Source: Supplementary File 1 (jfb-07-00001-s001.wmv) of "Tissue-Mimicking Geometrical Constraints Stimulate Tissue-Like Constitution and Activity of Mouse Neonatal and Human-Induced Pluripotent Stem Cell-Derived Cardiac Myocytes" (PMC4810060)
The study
The authors grow mouse neonatal and human-induced pluripotent stem cell (hIPSC)-derived cardiac myocytes on flat surfaces or on silicone rubber (PDMS) moulded into parallel lines, and compare cell shape, contractile apparatus, gap junctions and contraction.

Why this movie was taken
To view living hIPSC-derived cardiac myocytes (purchased Cor4U cells, no drug treatment mentioned) at the edge of a pattern, so both surfaces appear in one field. The vertical lines on the left are the pattern: narrow convex fillets (about 5-10 µm wide) alternating with concave chamfers (about 25-30 µm), repeating every 35 µm. The right side is plain substrate. The culture is probably six weeks old, as stated for the matching figure image. Unstained bright field with tilted illumination, so relief appears as shadows; no fluorescent marker. Video-rate recording; exact frame interval and duration are not stated for this file, and many frames are duplicates. No scale bar.

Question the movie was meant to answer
Do the cells move or contract, and how do the timing and direction of any movement compare between the patterned and plain areas?

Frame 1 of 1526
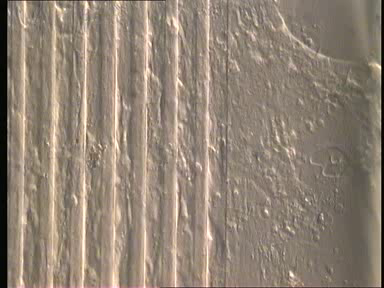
These are human cardiac myocytes derived from induced pluripotent stem cells, living on silicone rubber that is ridged on one side and plain on the other. Such cells normally beat spontaneously: an action potential admits calcium, calcium releases more from the sarcoplasmic reticulum, and myosin pulls on actin until calcium is pumped away. Gap junctions pass the excitation between neighbours, so connected cells can beat together, while the direction of shortening follows the myofibrils. The experiment therefore asks two separate things across this boundary: whether the two areas share timing, which depends on coupling, and whether the grooves set the axis of pull.

At this moment the cells in the grooves form elongated strands running parallel to the ridges, consistent with contact guidance. On the plain substrate they form a flatter, granular layer with no single obvious axis, thinning to smooth, apparently sparsely covered areas. The layer's free edge bows inward as a smooth arc, probably because contractile tension is held between anchored ends. Unstained relief shows neither sarcomeres nor junctions, and cell types cannot be distinguished, so some cells may be non-myocytes. One still frame cannot tell whether the tissue is resting or mid-beat.

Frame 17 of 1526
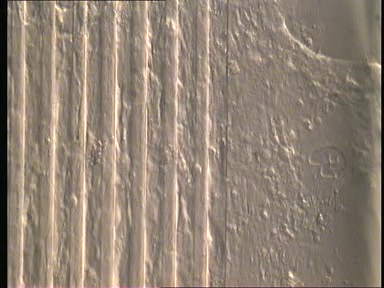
The culture is caught in the later part of a beat and then relaxes, on both surfaces together. At frame 1 the plain sheet is still displaced toward the sparse area and far margin. By about frames 7 to 10 its cells have swung back toward the ridges, and the free edge with them, after which the motion dies away and the sheet has nearly settled at frame 17. The ridges and the bare substrate stay put, so the cells are moving rather than the field. Shifts of one to three micrometres within a few frames are far too fast for crawling and fit calcium-activated myosin tension being redistributed between connected cells and then released as calcium is pumped away.

In the grooves the granular cluster slides along the ridges by about 4 µm between frames 1 and 13 and then starts back, with almost no sideways movement. Lanes nearer the plain area move along the ridges too, but in the opposite direction. The groove cells therefore already show a preferred axis, parallel to the pattern, and they move in the same few frames as the sheet. Opposed movement in separate lanes is hard to explain as simple tugging from the plain side. A full beat from rest is still needed to see how contraction starts.

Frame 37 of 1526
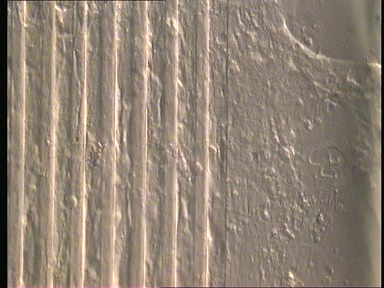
The culture finishes relaxing and then rests, on the plain substrate and in the grooves alike. The last slow settling ends by about frame 25, with the groove cells a few frames behind the plain sheet. From there to frame 37 nothing moves: the looped outline in the sparse area, the folded patch at the sheet's inner margin, the free edge and the granular cluster all hold their positions. The long folds and trailing line of the inner-margin patch are therefore its resting form, and the shape changes of the opening frames belonged to a beat already under way.

During such a pause, calcium would be low in the cytosol and few cross-bridges attached, so passive elasticity and the cells' adhesions set the shape. That every region returns to stillness at nearly the same time is what a coupled tissue following one rhythm would do, although separate pacemakers with similar rates could look alike over one beat. The slow, tapering return contrasts with the faster movements before it and fits gradual calcium removal and elastic recoil. The pacemaking cells would meanwhile be drifting toward their next action potential, which this unstained view cannot report.

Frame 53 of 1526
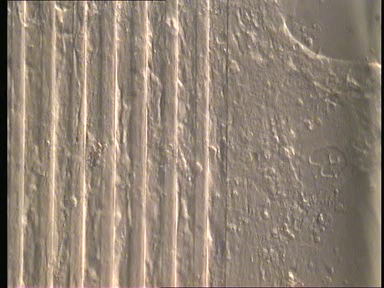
The culture is still resting, and no region visibly moves. The inner-margin patch keeps its long folds and trailing line, the looped outline keeps its shape, and the free edge and the groove cells hold position through about frame 52. The pause has now lasted at least 27 frames since the tissue settled near frame 25, roughly as long as the whole visible part of the previous beat that this movie caught.

A rest this long and this complete suggests that calcium has been cleared from the cytosol by SERCA and the sodium-calcium exchanger and that no part of the field is firing on its own in between. That counts against independent fast pacemakers in the grooves or the sheet. Stem-cell-derived myocytes generally depolarise slowly during such intervals until one group reaches threshold, but that is known from other work and not seen here. The unchanged strands and bowed edge also show that resting tension is balanced by attachment.

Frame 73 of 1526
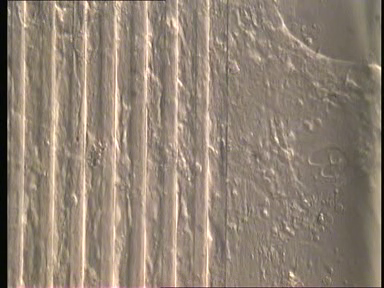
The whole visible tissue beats, on both surfaces and almost together. Between frames 52 and 55 the plain sheet starts to converge on its inner margin beside the sparse area. The patch there moves about 5 µm, its long folds and trailing line collapse into a rounder shape, and a thin oblique fold appears beside it, probably a line of tension. The looped outline is carried about 3 µm toward the far margin, and the free edge is drawn inward. Fast onset and slower recovery suit calcium-triggered shortening followed by calcium removal.

The groove cells start within about the same three frames, with the lanes farthest from the plain area slightly later. By frame 58 the granular cluster has slid about 4 µm along the ridges, while lanes near the boundary move about 1 µm the other way. Sideways movement is several times smaller. Plain cells next to the boundary meanwhile move mainly across the ridge direction, so pull from the sheet alone would not give this pattern. The grooves probably hold their own contracting cells, with shortening channelled along the ridges. Shared onset suggests electrical coupling across the boundary, though one beat cannot prove it.

By frames 70 to 73 the patch has regained its folds and the sheet is swinging back past its resting position.

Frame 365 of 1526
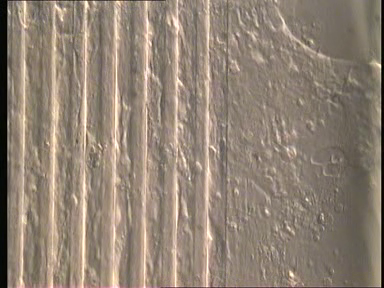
The culture beats regularly as one unit, with four further contractions beginning near frames 126, 200, 275 and 350. The interval is about 74 to 75 frames, and there are no extra beats between them. In each, the inner-margin patch rounds up abruptly, the looped outline is carried toward the far margin, and the granular cluster slides along the ridges, all starting within a few frames. The patch keeps its long folds until about frame 349, is rounder by 355 and has partly regained its folds by 365. The oblique fold stands out while the patch is shortened, probably marking tension not aligned with the ridges.

Each beat has two phases: after the first pull, nearly every region swings past rest in the opposite direction about 20 to 27 frames after onset, then settles. In stem-cell-derived myocyte monolayers on rigid surfaces, such multiphasic motion occurs despite uniform action potentials, because stronger cells first stretch weaker neighbours and are then stretched in turn (PMC9299844). Something similar probably happens here.

The groove cells move along the ridges in every beat, with neighbouring lanes repeatedly opposed. The strands and bowed edge return to the same places, so the cells are contracting without migrating.

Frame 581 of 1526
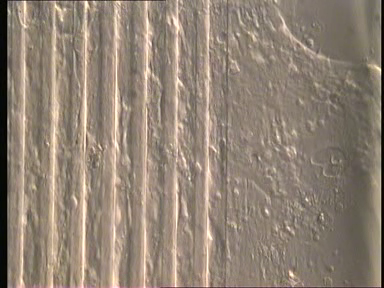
The tissue keeps beating together, but one slow, unusual pull interrupts the rest at the far margin of the plain sheet. From about frame 376, late in the beat that began near 350, the tissue there is drawn about 8 µm outward along the margin. It holds until about 403 and creeps back, still incompletely, by 424. The looped outline and the inner-margin patch follow by one to two micrometres, whereas the groove cells finish their normal beat and stay at rest. The gradual rise and decline with distance suggest a mechanical pull from one site, perhaps a prolonged local contraction at or beyond the field edge; floating material would not drag the sheet. It also shows that pulling the plain sheet does not by itself move the groove cells.

The next beat still arrives on time near frame 425, so the pacemaker was not reset. Beats follow near 497 and 568, now about 72 frames apart. The patch rounds by 572 and begins to recover by 581, with the oblique fold visible and the outline still displaced, as at 365.

Since the pull, the far margin stays displaced through each beat instead of moving in two separate humps. Its attachment or tension has probably altered, while the grooves keep their opposed, ridge-parallel movement.

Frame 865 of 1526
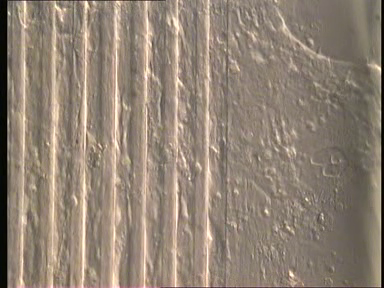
The tissue keeps one rhythm across both surfaces with no visible slowing, so its pacemaking and calcium cycling are probably stable. Four beats begin near frames 638, 710, 780 and 852, about 71 frames apart. The inner-margin patch holds its long folds between beats, is rounder by 856 and has partly recovered by 865, closely matching 793. The oblique fold again appears with shortening and fades during recovery, as expected of transient tension.

The looped outline starts moving within a frame or so of the patch in each beat and is still displaced toward the far margin at 865. The two are locked together, which fits a tissue driven by one source of excitation. In monolayers of these purchased cells, a small faster region typically sets the rate for the rest (PMC5732978); its location cannot be seen here.

The groove cells also answer every beat. The granular cluster again slides about 4 µm along the ridges, opposite to the lanes near the boundary, and then reverses, so both timing and axis repeat. The bowed edge and strands return to the same rest position, showing that attachments withstand the load.

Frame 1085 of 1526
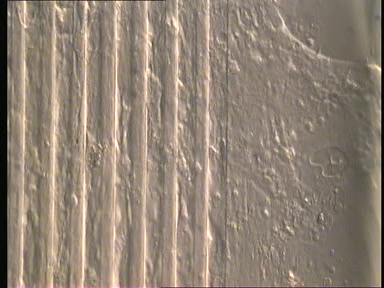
The tissue contracts and recovers at about the same rate on both surfaces, with beats near frames 924, 996 and 1068, so pacing and calcium removal have probably not drifted. The inner-margin patch holds long folds and a trailing line from about frame 1022 to 1058, is rounder by 1076, and has regained much of its length by 1085. The cells at 1085 are more extended than at 865 because this frame falls about three frames later in the beat, and do not imply weaker contraction. The oblique fold again stands out at shortening and fades afterward.

The looped outline is nearer its resting shape than at 865 for the same reason. It still starts with the patch in each beat, so nothing here calls for a separate pacemaker.

The groove cells follow each beat with the same movement along the ridges and the same opposition between lanes. Beyond the granular cluster the displacement falls off along its own strand, so that stretch shortens by a few per cent while the stretch on the other side lengthens. This is direct support for force generated or carried along the ridges, although relief alone cannot show which cells hold the active sarcomeres. The bowed edge and strands keep their arrangement, showing stable attachment.

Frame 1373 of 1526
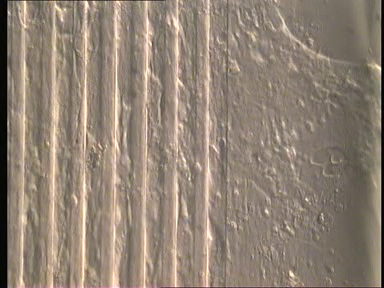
The tissue keeps beating as a unit with no visible loss of rate or recovery, with contractions near frames 1142, 1214, 1286 and 1358, about 72 frames apart. Pacemaking and calcium handling therefore probably remain steady. The inner-margin patch regains its folds after frame 1301, holds them extended through about 1355, is rounder by 1364 and is lengthening again by 1373, where it closely matches 1301. The oblique fold is again clearest around shortening and early recovery, supporting transient off-axis tension.

The looped outline is still displaced toward the far margin at 1373, in the same beat and near the same stage as the patch, so the two remain locked. The granular cluster and the groove strands share that beat too. They move almost purely along the ridges, a fraction of a frame to a few frames after the patch, with the latest motion in the lanes farthest from the plain area. A lag of this kind may reflect spread of excitation from the plain side or slower mechanical loading in outer lanes; the movie does not separate them.

The far margin still stays displaced through much of each beat, although its two humps are becoming easier to tell apart again. The bowed edge and strands hold their places.

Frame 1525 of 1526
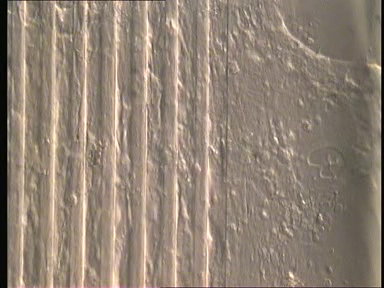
The tissue is still beating together as the movie ends, with contractions near frames 1430 and 1502, so pacemaking and calcium removal probably stayed steady throughout. The inner-margin patch holds long folds from frame 1453 to 1498, is rounder by 1507, and regains most of its length by 1525. The oblique fold is clear at 1507 and has faded by 1525, again as expected of transient off-axis tension.

At 1525 the tissue is in the second phase of this beat, not at rest. The looped outline and the patch have both swung slightly past their resting positions toward the ridges. The granular cluster is displaced along the ridges opposite to its first movement, and the lanes near the boundary are reversed as well. All regions are thus at one stage of one beat, which favours a shared rhythm across the patterned and plain areas.

The size of the movement is unchanged from the first beats: about 5 µm at the patch and 4 µm along the ridges at the cluster. The movie therefore shows that the grooves orient the cells and also confine their beating movement to the ridge axis, while cells on the plain substrate move in many directions.

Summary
These human iPSC-derived cardiac myocytes beat spontaneously and together on both surfaces while holding their positions. Known physiology explains each beat: an action potential admits calcium, myosin shortens the myofibrils, calcium is cleared and elastic recoil restores the cells. Here, motion is seen but calcium is not. The movie opens late in a beat, rests from about frame 25 to 52, then shows 21 beats from frames 52-55 to about 1502. The interval is about 74 frames at first and 72 after frame 425, with no extra beats. In each, the plain sheet converges on its inner margin beside the sparse area, the patch there moves about 5 µm and rounds up, and the granular cluster slides about 4 µm along the ridges. Some 20 to 27 frames after onset most regions swing past rest the other way, then settle for roughly half the cycle. Movement size does not decline, and the strands and bowed edge return each time, so attachments hold.

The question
The cells contract rhythmically and do not migrate. Timing is shared: patterned and plain areas move in every beat (for example frames 52-58), the looped outline stays within about half a frame of the patch, and most groove lanes follow within about two frames, the outermost by about six. This fits electrical coupling, but cannot show where excitation begins, since contraction in such sheets can start at several sites although excitation spreads from one (PMC7511828). Direction differs: groove cells move almost purely along the ridges, whereas plain cells move along several directions toward the inner margin. Neighbouring lanes move oppositely, and a stretch of the cluster's strand shortens by a few per cent. When the plain sheet alone was pulled at frames 376-424, the groove cells stayed still. Together these make passive dragging an unlikely explanation and support shortening guided by the grooves, though sarcomeres are not visible.

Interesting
First, every beat has two opposed phases on both surfaces. In monolayers on rigid surfaces, similar multiphasic motion occurs despite uniform action potentials, as stronger and weaker cells stretch one another in turn (PMC9299844). Confidence in the two phases is high and in this cause moderate. Combined voltage and motion imaging, with softer silicone for comparison, would test it.

Second, the far margin is pulled about 8 µm outward around frames 376-424, fading with distance into the sheet. The next beat is on time near 425, but afterwards the far margin stays displaced through each beat instead of moving in two separate humps. A prolonged local contraction or a mechanical tug is possible; the cause lies at or beyond the field edge. A wider field with calcium imaging and substrate beads would separate these.

Third, outer groove lanes start later than lanes near the plain area. This could be slow conduction across ridges or slower mechanical loading, with low confidence in either. Voltage imaging with and without a gap-junction blocker would decide.

